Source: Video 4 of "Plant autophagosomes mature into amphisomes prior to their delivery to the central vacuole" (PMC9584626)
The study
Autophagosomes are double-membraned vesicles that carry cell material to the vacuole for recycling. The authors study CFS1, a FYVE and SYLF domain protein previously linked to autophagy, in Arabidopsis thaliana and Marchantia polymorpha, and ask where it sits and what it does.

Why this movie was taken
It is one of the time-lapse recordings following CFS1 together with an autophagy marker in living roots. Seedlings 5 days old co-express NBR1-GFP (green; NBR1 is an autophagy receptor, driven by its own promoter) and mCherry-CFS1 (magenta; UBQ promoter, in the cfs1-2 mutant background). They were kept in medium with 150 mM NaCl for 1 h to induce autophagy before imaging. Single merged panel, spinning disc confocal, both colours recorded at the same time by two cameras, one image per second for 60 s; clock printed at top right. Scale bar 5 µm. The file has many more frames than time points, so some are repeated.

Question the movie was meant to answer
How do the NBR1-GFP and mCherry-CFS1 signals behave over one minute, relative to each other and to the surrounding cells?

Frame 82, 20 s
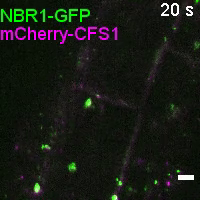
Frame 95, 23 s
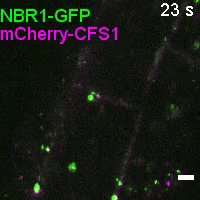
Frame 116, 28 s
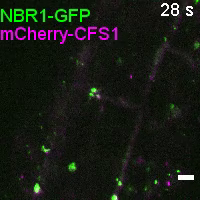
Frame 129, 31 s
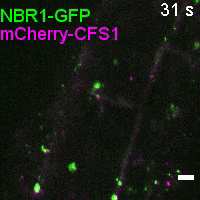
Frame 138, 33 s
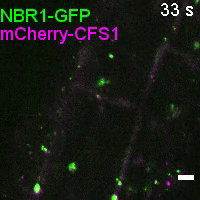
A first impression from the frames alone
Cargo changes shape on arrival at the CFS1-bearing pair; NBR1 signal shifts from one lobe to another before it leaves. Seen: the tapered cargo becomes round between 21 and 22 s, just as it halts. A small NBR1 lobe appears on the side facing the pair. Over the next 5 s the small lobe becomes the brighter one while the first shrinks, and the brighter lobe then leaves, with the pair left in place. Inference: a linked cluster may roll through the focal plane while held at the pair, or NBR1 cargo may be remodelled or partly split at a docking site. The timing with the stop is what makes it notable. A single plane cannot separate rolling from material exchange, and this is one event.

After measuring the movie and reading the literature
Autophagy cargo forms two lobes at cell border
In one event in one salt-stressed root movie, a bright body of autophagy cargo slows at a cell border, shows two lobes astride it, and over about eight seconds its signal shifts from the near to the far lobe before it moves on; the authors already describe this as squeezing through a membrane, and a single focal plane cannot prove it.

What cannot be tested comes first. This is one event (1 of 1 large mobile NBR1 body in the movie), in one focal plane, without a wall or membrane marker. Cell-to-cell transfer and its route are untested.

Plant cells pack NBR1-marked waste into autophagosomes for delivery to the vacuole. Here one large NBR1 body travels up a root cell, slows at a cross-border, changes shape and leaves. The first reader saw the shape change and linked it to a stationary NBR1-CFS1 spot.

The observation holds. After removing repeats, the tapered body rounds up between 21 and 22 s and becomes two lobes. Fitted signal falls from 8024 to 2285 in the near lobe and rises from 1379 to 7166 in the far one; the sum varies by 3.9%. A model-free count agrees: the fraction beyond the border rises from 0.04 to 0.87. Speed drops from 1.04 to 0.33 µm/s and recovers.

The link to the CFS1 spot is not supported. The lobe axis follows the normal of the border, the spot shows no step in brightness, and the body was as slow in its first 11 s with no spot near.

Passage past a constriction is my leading reading, at about 0.45. Against it, a rigid tilted pair drifting through focus reproduces the lobe fluxes almost exactly, so the constant sum decides nothing; the reader's proposed test fails for the same reason. What still favours squeezing is that dim lobes stay narrow and that slowing and axis match the border. Also against it: the waist creeps 1.2 µm, the last residue is broad, and the body dims and broadens soon after, so it is probably moving in depth. An equal-lobe roll is disfavoured because separation should have reached at least 6.3 px and was 4.8. A shadow at the border is rejected because the total would have dropped; refraction is untested.

This is not new. The Speculation section says a punctum "squeezed through a membrane, which looks like movement from one cell to another", and a reviewer noted the split and a possible artefact. No figure I opened plots it. The nearest other case, plastids through 1.5-µm wall pores, is in graft callus.

It repeats in 0 of 3 other movies; in the only other NBR1 movie, 0 of 1 large mobile body at a junction does this. The finding is real, already described by its authors, and unproven as squeezing or transfer.

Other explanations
1. Tilted rigid two-body cluster drifting through focus, about 0.28. FOR: fits both lobe fluxes with rms 106 and the slight dip in the sum, with constant lateral separation by construction; lobe height difference about 1.0-2.6 µm for sections of 1.0-2.5 µm; later defocus; two bodies seen after departure. AGAINST: dim lobes of 1.3-1.6 px versus 3.2 px or more expected, but that estimate is for widefield and overstates blur in a confocal; the drift would have to coincide with the border.
2. Rigid rolling (tilt changing), about 0.07. The sum test proposed by the reader does not discriminate (+10% at midpoint). AGAINST: an equal-lobe roll predicts 6.3-8.4 px separation at 50:50; observed 4.8. Unequal lobes not tested.
3. Docking or remodelling at the CFS1 pair, about 0.08. FOR: slows 1.6 µm away. AGAINST: pair shows no step, lobes follow the border, equally slow early with no pair nearby. A test against random stops needs many cargos; there is one.
4. Optical effect of the border, about 0.1. A simple shadow stripe is rejected: it would cut the total to 0.51-0.75 at midpoint, which is not seen. Refraction was not tested.
5. Compression, repeats, scaling, under 0.05: nine distinct images, static bodies steady.

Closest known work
PMC9584626 (opened; source): the same event in the same movie, described as squeezing through a membrane and moving between cells; lacks lobe measurements and a focus-drift alternative. That is all that is left as new here.
PMC7775762 (opened): whole plastids move through wall pores up to 1.5 µm in graft callus; same scale of body, but pores shown by electron microscopy and special tissue.
PMC3885808 (opened): virus-induced 6K2 vesicles cross into adjacent cells by photoactivation; needs infection, not autophagy cargo.
PMC5561093 (not opened, search result only): CFS1 on ESCRT-I-positive late endosomes.
My searches found no follow-up on autophagosome or NBR1 bodies crossing plant walls.

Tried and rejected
Sum conservation as a test of rolling versus transfer: fails, since rolling and focus drift also nearly conserve it. Lateral separation rules against an equal-lobe roll but not against a fixed-tilt drift, so my earlier use of it was too strong. Shadow-stripe model rejected. Straight extrapolation of the right-hand border was misplaced at the crossing; local ridge used. CFS1 on the cargo: unreadable because of channel mixing. Suspected duplicate at t24/25: distinct image. Chance test of stops near CFS1 bodies: cannot be run with one mobile large body.

